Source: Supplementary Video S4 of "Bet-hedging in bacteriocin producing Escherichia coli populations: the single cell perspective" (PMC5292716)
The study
The authors use time-lapse microscopy to follow single E. coli MG1655 cells and their descendants, some strains carrying a plasmid operon for a colicin (A, E2 or E7, antibiotics that kill close relatives), and measure reporter fluorescence, cell length and division.

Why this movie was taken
It is the control without a colicin operon and without the inducer mitomycin C. The cells carry the low-copy reporter plasmid pUA66-ColE2, in which the colicin E2 promoter drives GFPmut2; Methods also list an empty pBR322 plasmid. Cells were pre-cultured in M9 medium and placed on an M9 glucose agar pad at 37 °C, where they grow as a monolayer. Single panel, apparently a phase-contrast image (dark cells, greenish background) overlaid with GFP; bright green reports promoter activity. 100x objective; images were recorded every 10 min, but no clock or scale bar is evident. The identification rests on caption and file order; no label in the frames confirms the strain.

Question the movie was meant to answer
In cells lacking the colicin operon, is there reporter fluorescence, in which cells and when, and how do cell length and division compare between fluorescent and non-fluorescent cells?

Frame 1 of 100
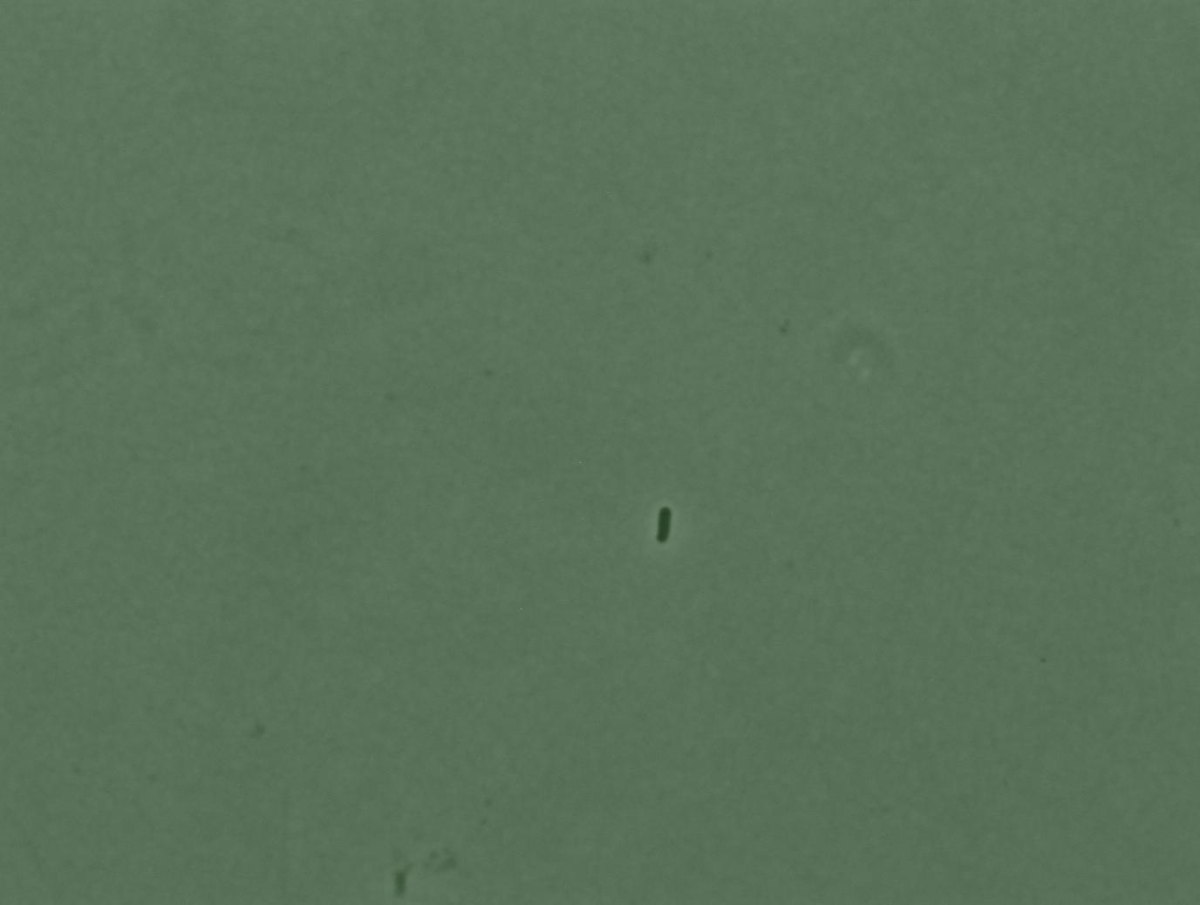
A single E. coli cell is starting to found a microcolony on the agar pad, with glucose as its carbon source. It should elongate by inserting new wall along its sides, then divide at midcell, where FtsZ assembles the division ring, so that its descendants spread as a monolayer.

The reporter in each cell, the colicin E2 promoter driving GFPmut2, reads out the SOS response. From other work, LexA holds this promoter off until RecA, assembled on single-stranded DNA, makes LexA cleave itself. The same switch releases SulA, which blocks FtsZ, so a damaged cell can both fluoresce and grow long without dividing. With no mitomycin C, any activation here would have to come from spontaneous damage, such as a broken replication fork, or from promoter leakage. With no colicin operon, neither a colicin nor its lysis protein can account for what bright cells do, which makes this the baseline for length and division.

The founder is now a short, straight rod with no clear constriction, so it is neither filamentous nor visibly finishing division. It shows no GFP above background, consistent with a repressed promoter, though weak expression could be missed. A small, indistinct object near the field's edge could be another cell or debris.

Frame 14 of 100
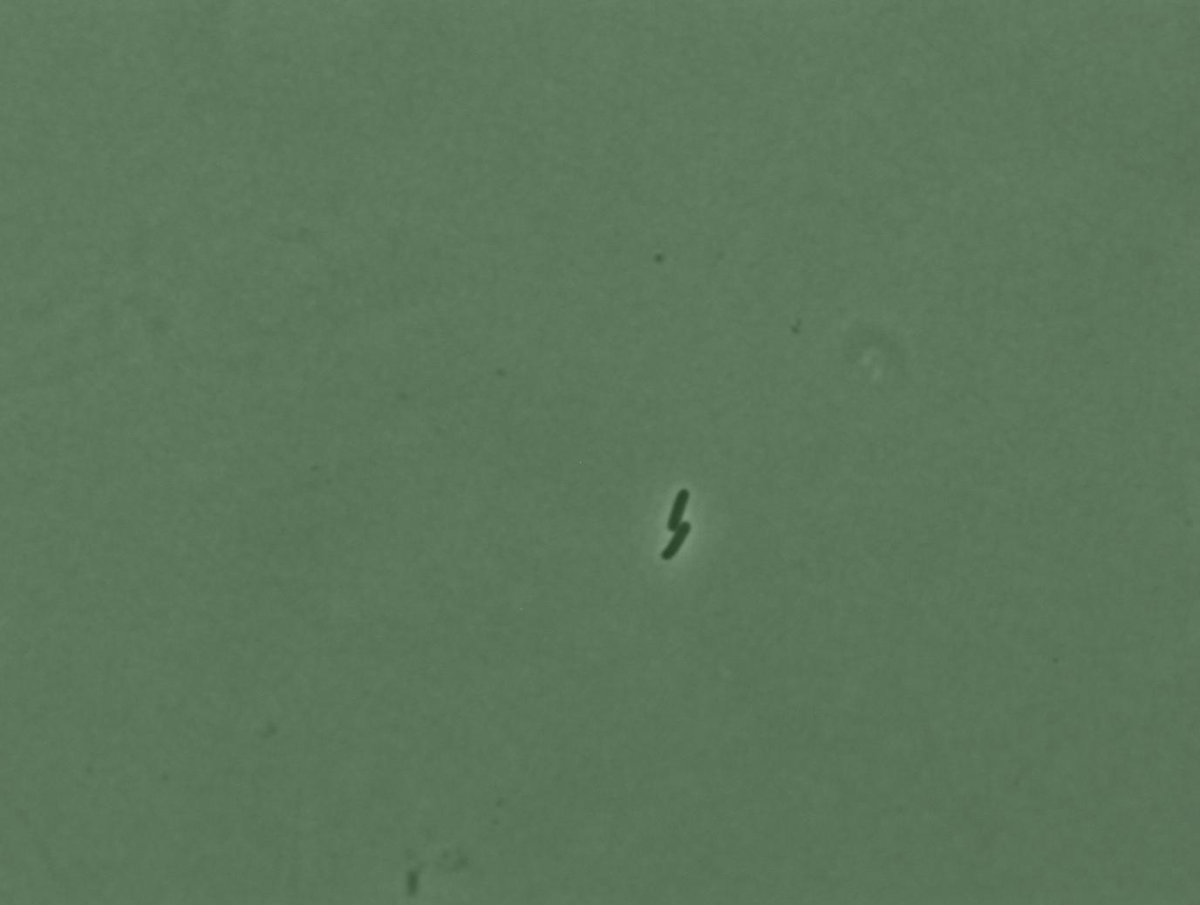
The founder has completed its first cell cycle on the pad and divided into two daughters. It roughly doubled in length while keeping its width, as expected if new wall goes into the sides rather than the poles. It then pinched at midcell, presumably where the FtsZ ring directs septum synthesis, and gave daughters of similar length. Division at about twice the starting length shows no SOS-type division block, and neither the founder nor its daughters show GFP above background, which fits a promoter still held by LexA.

The daughters soon lost their end-to-end alignment: their new poles slid past each other, leaving the cells kinked and partly side by side. Probably each cell kept elongating while friction with the agar resisted its outer end, so the line buckled at its weakest point, the fresh division site. Such slippage turns a chain into a compact monolayer.

The object near the edge has not grown, so it is debris or a non-growing cell.

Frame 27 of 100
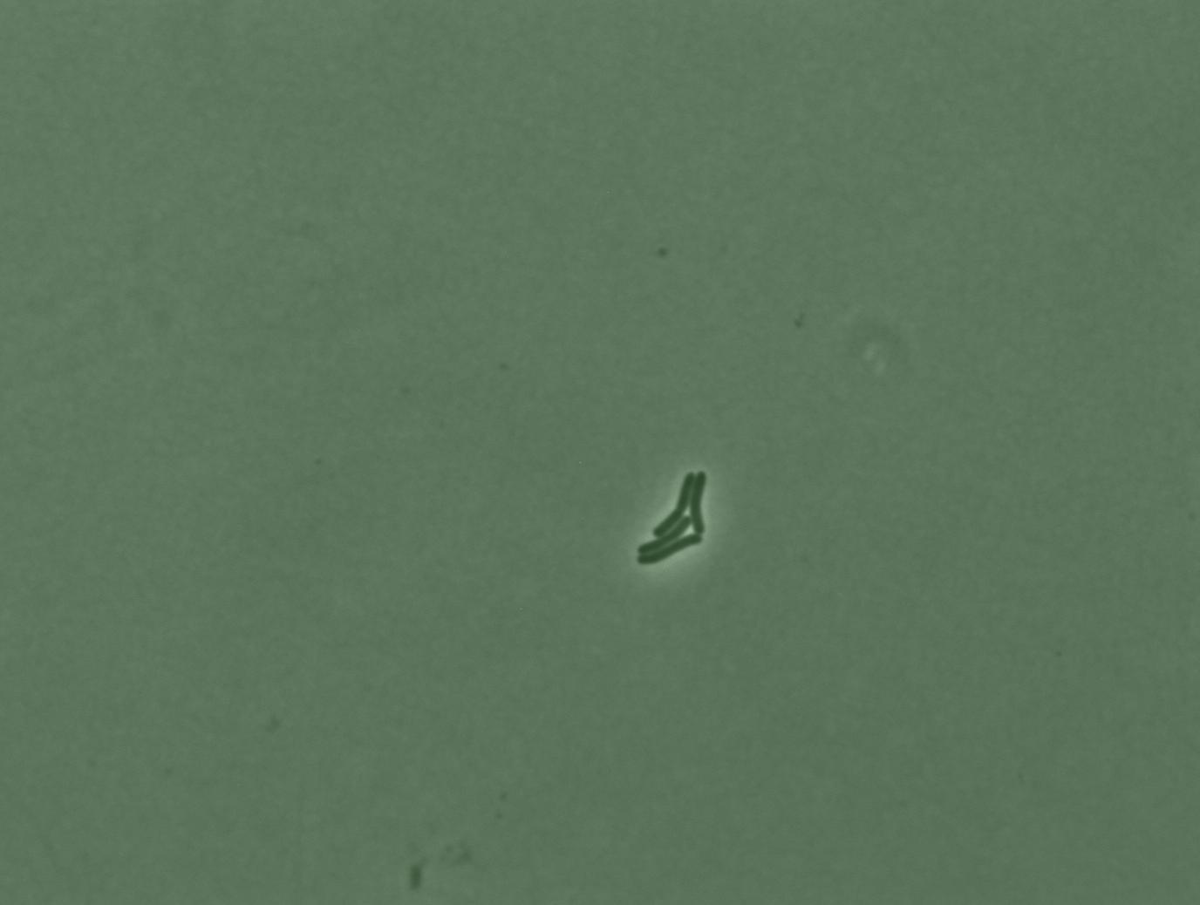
The microcolony has gone from two cells to four, and both lineages are keeping pace. The daughters first slid past each other until they lay side by side. They then divided at midcell within a few frames of one another, forming two pairs. Near-synchronous division is expected of sisters that shared a birth time and similar size. It shows that neither lineage is held in a division block.

The four granddaughters have since elongated and are well past their birth length. One is sharply bent, either flexed by its neighbours or starting to divide at the bend; no septum is clear enough to decide.

Growth is also reshaping the group. The two pairs hinged apart at the recent division sites, and one cell's inner end slid along a cell of the other pair. Probably elongation pushes the cells against one another while contact with the pad resists their movement, and this load curves the rods.

No cell shows GFP above background, so there is still no evidence of SOS induction.

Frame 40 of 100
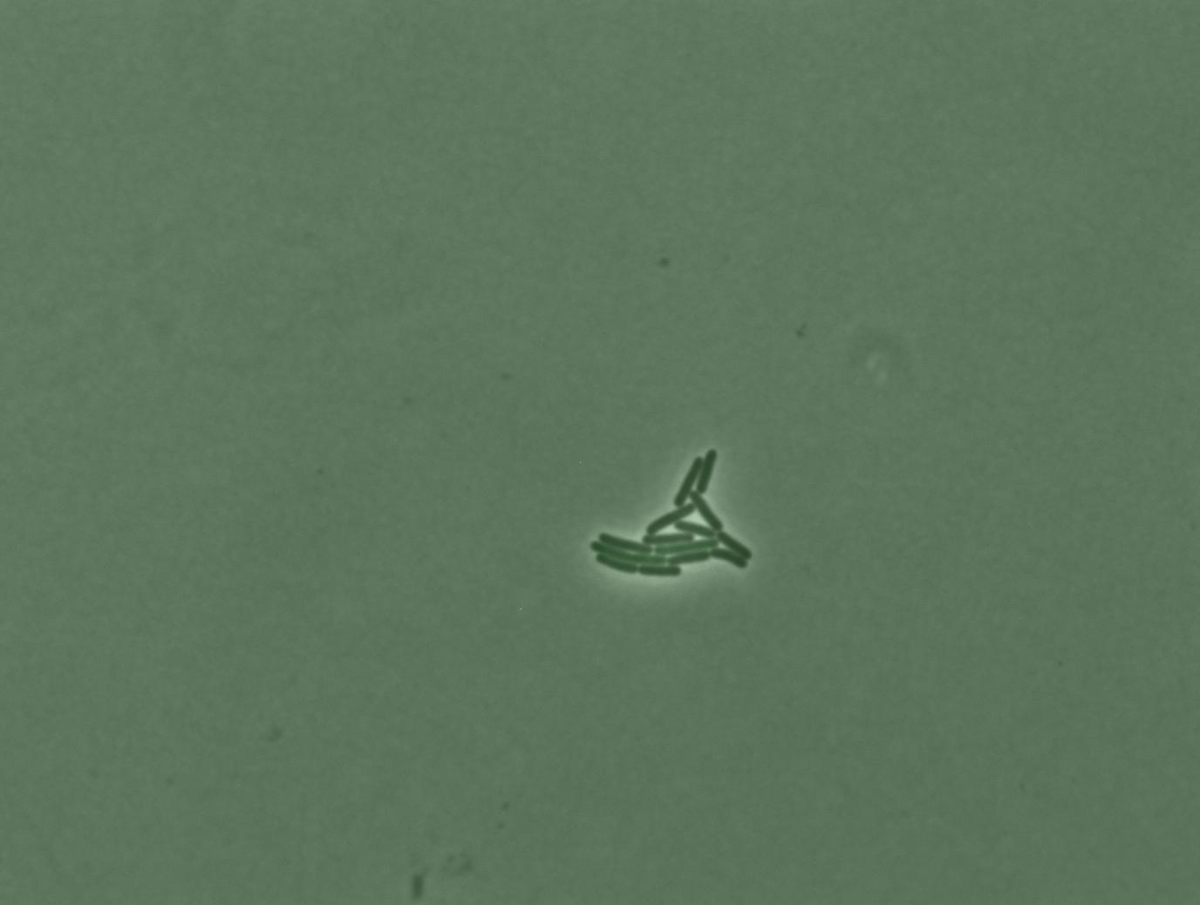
Two cells in the dense part of the microcolony now show weak GFP, the first sign of colicin E2 promoter activity, and they are also late to divide. The bent cell split at its bend, which resolves the earlier doubt, and within about half an hour all four cells became eight. Six of those have divided again, leaving fourteen. The two missing divisions match the two fluorescent cells, each still one undivided rod and longer than its neighbours; one is close to twice as long.

These cells are sisters, born when the inner rod of the lower pair divided at about 4.5 h. One began to glow by about 5 h, only some 30-40 minutes after birth, and the other followed later, so that they are now about equally bright. A shared origin suggests that their mother passed on DNA damage or already active RecA, so LexA fell in both; SulA could then be holding back FtsZ. Promoter leakage plus ordinary variation in cycle timing remains possible, because the longer sister is only slightly beyond the length at which earlier generations divided. No colicin is needed for this pairing of fluorescence and delay.

Elsewhere, newborn cells hinge apart at division sites, opening gaps between rods.

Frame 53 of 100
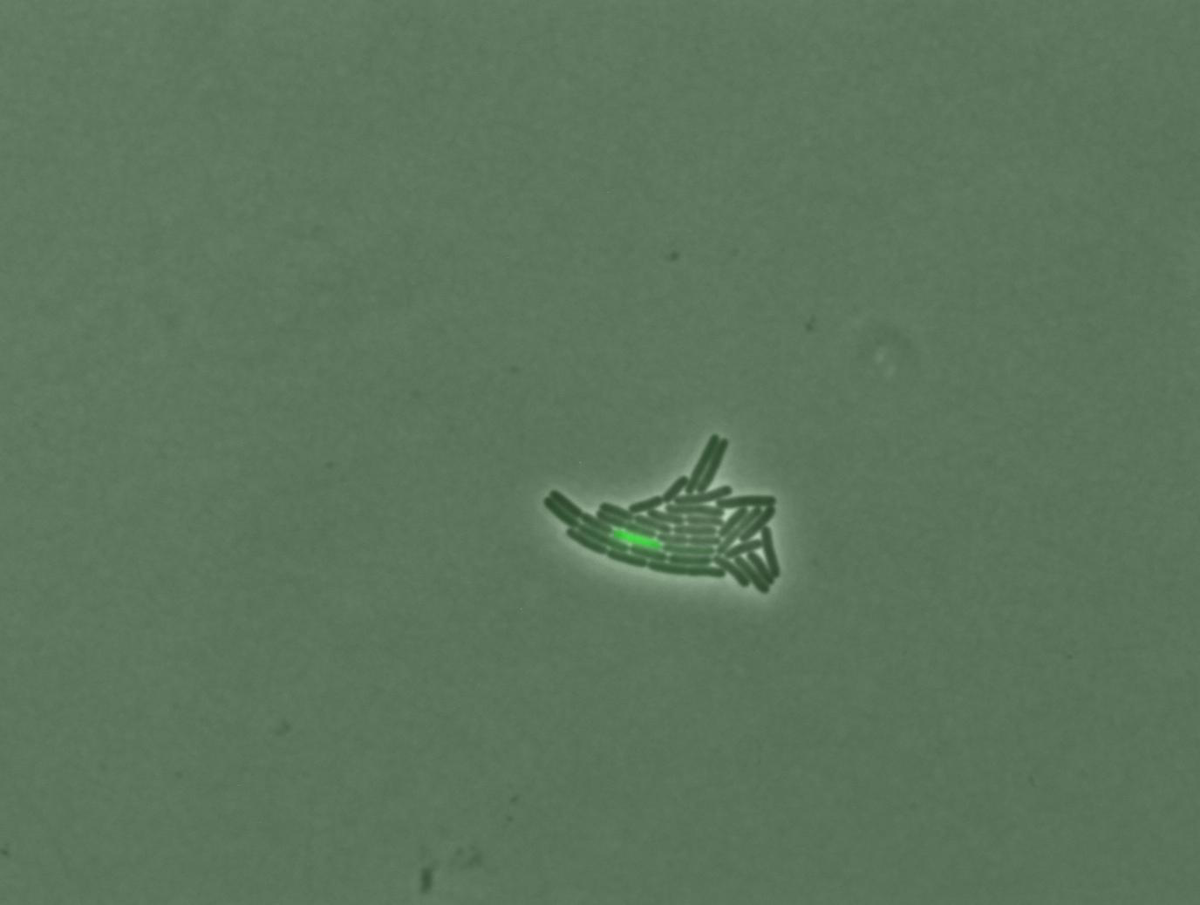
One cell inside the microcolony has switched the colicin E2 promoter on strongly, while its neighbours stay dim. The two weakly fluorescent sisters both divided soon after the last note, so their delay was only some 40-50 minutes and the suggestion of a lasting SulA block in them is weakened. Their daughters kept faint GFP but did not brighten.

The strong cell came from elsewhere: it was born at about 6.8 h in the dim row lying alongside, by division of a non-fluorescent rod, and is a cousin of the weak cells rather than a descendant. It was at the dim level of its row when born and began to brighten steeply at about 7.7 h, within an hour of birth. Inherited GFP therefore cannot explain it, and because growth can only lower GFP, this cell must be making it faster than it expands. The likely cause is spontaneous DNA damage: RecA filaments trigger LexA cleavage and open the promoter, although a chance burst of transcription is possible.

The bright cell is no longer than its longest neighbours and remains intact, so strong promoter activity has not yet brought filamentation.

The colony has roughly doubled to about thirty cells, so growth continues around it. Elongating rods slid alongside one another, closing the central gap and packing into parallel rows.

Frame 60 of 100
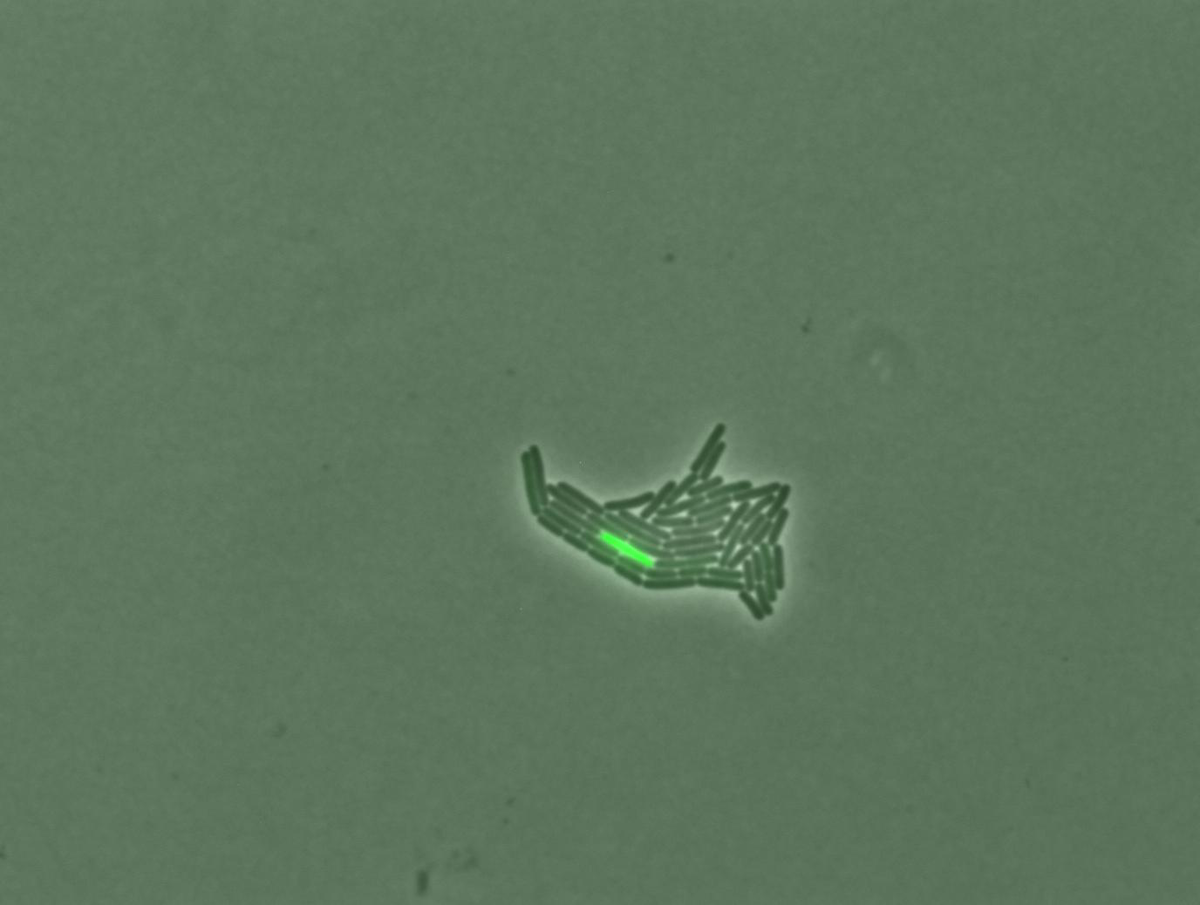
The bright cell keeps its colicin E2 promoter strongly active, and it has stayed one rod while many neighbours divided. Its GFP rose further over these 70 minutes, so synthesis still outpaces dilution, which favours sustained induction over a brief burst of transcription. The display is now close to saturation, so I can't tell whether synthesis is still accelerating.

The cell lengthened by only about a quarter and shows no clear septum, while the colony grew from about thirty cells to roughly forty-five. SulA blocking FtsZ could explain the missing division, but the modest elongation suggests its growth has slowed too. It now matches or slightly exceeds its longest neighbours, though glare blurs its ends, so it is not yet a filament. It remains intact.

The dim cells keep cycling. At the colony's tapered end, two side-by-side rods swung outward at their junction with the row, probably buckling under growth pressure, while dividing cells at the opposite end filled the open gap there with parallel rods.

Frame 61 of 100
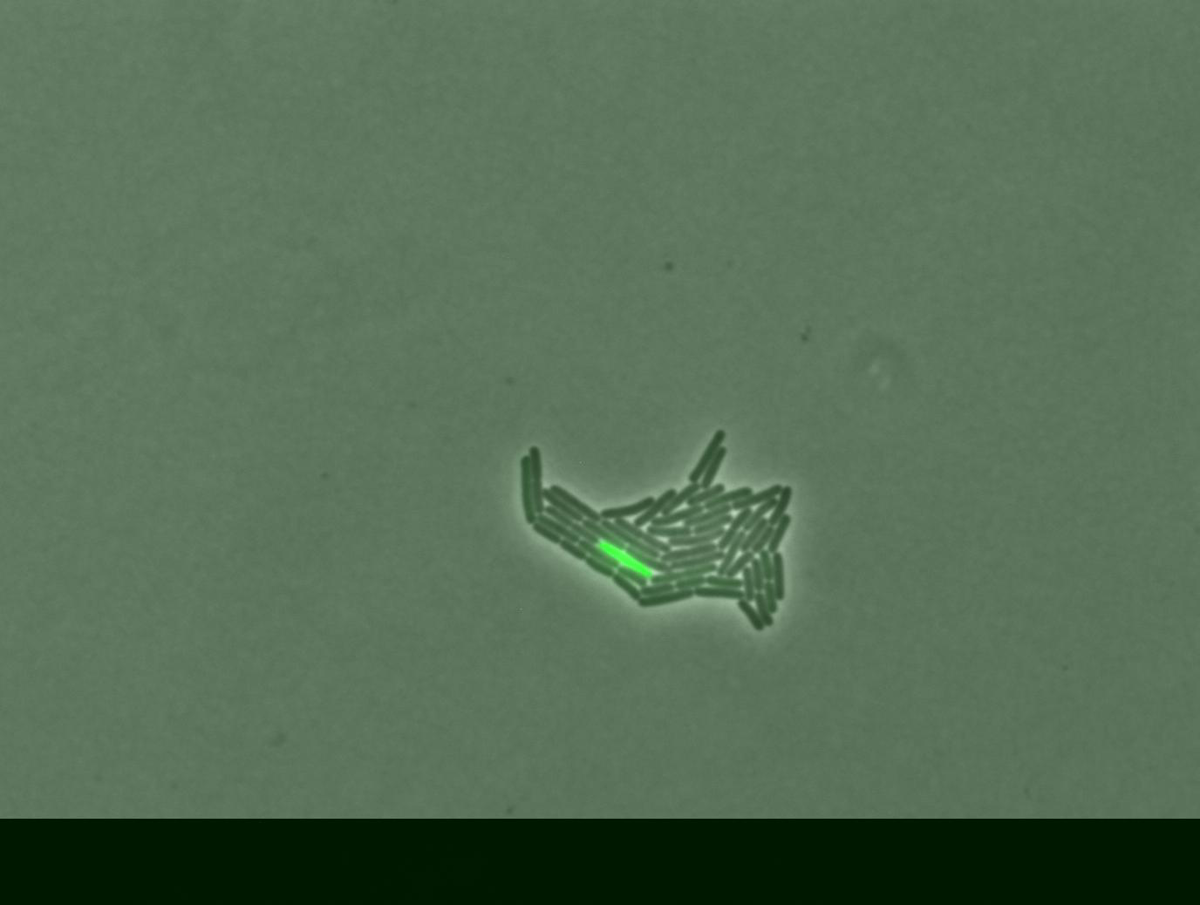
The bright cell still holds high GFP as one intact rod, with almost no elongation and no visible septum over these 10 minutes. That is only a fraction of a cell cycle, so it neither proves nor rules out a SulA division block, and the saturated signal hides any change in promoter activity. Its neighbours stay dim, so induction remains confined to this one cell.

The clearer event is mechanical. Once the shift of the whole field is discounted, the outer row next to the bright cell's inner end has bulged outward by roughly a cell width, turning a smooth bend into a sharp corner at a junction between cells. Growth along the aligned rows probably compressed that edge until it buckled at its weakest point, a pole-to-pole contact. At the tapered end, the paired rods swung slightly more upright and slid along each other, which fits the same growth pressure. Neither movement suggests lysis or a response to the fluorescent cell.

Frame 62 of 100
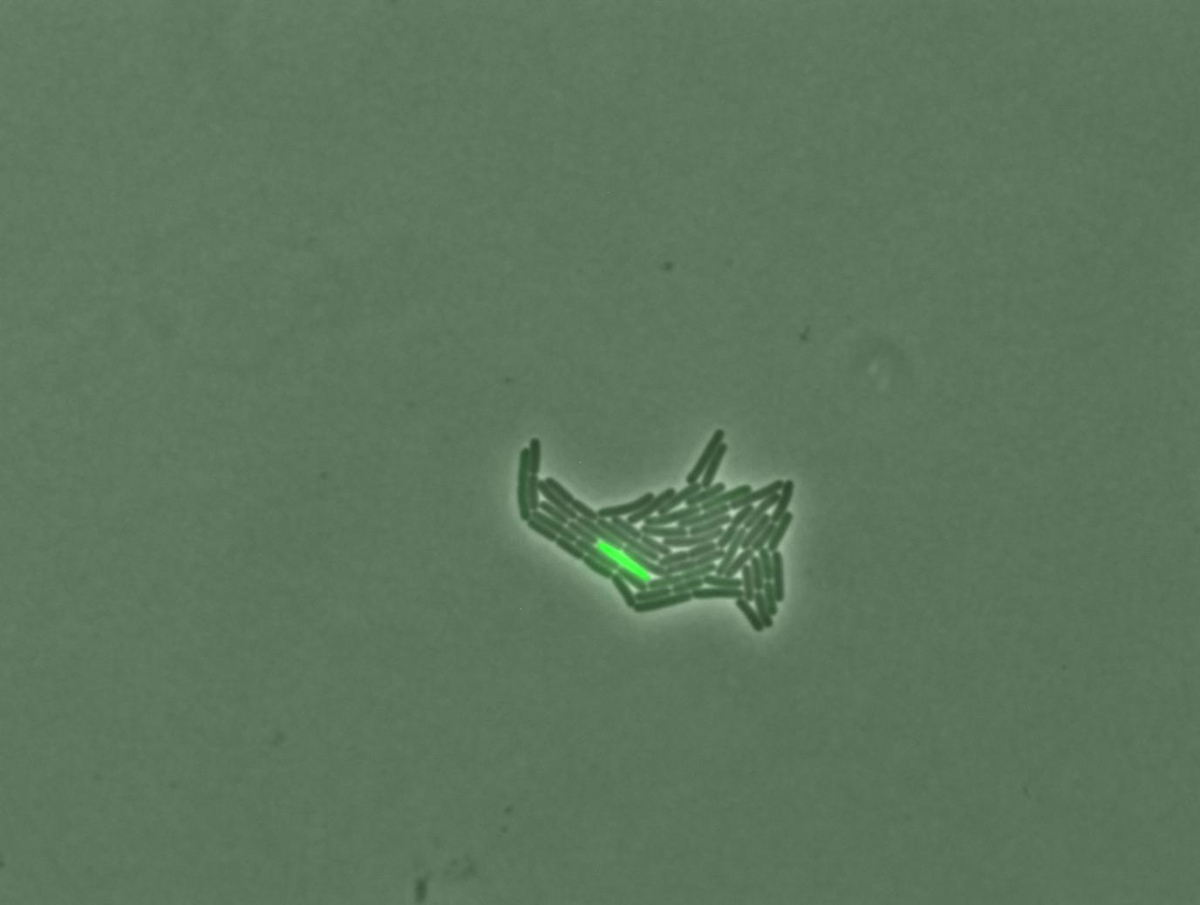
The colony keeps growing around the bright cell, which itself has not measurably elongated for a second 10-minute interval. It remains one intact, strongly fluorescent rod with no resolvable septum. Two flat intervals add slightly to the case that its growth has slowed as well as its division. SulA alone would not explain that, since it blocks FtsZ but normally lets the cell go on lengthening. DNA damage or the burden of heavy expression might, though 20 minutes is short and glare blurs the poles.

By contrast, the paired rods at the tapered end have extended outward, and one now shows a break near its middle, so it is probably completing division.

The outer row's corner next to the bright cell's inner end has pushed out further, with one rod pivoting more steeply. This buckle is therefore progressing rather than flickering, as expected if growth along the rows keeps loading that weak junction. Neighbours show no comparable induction.

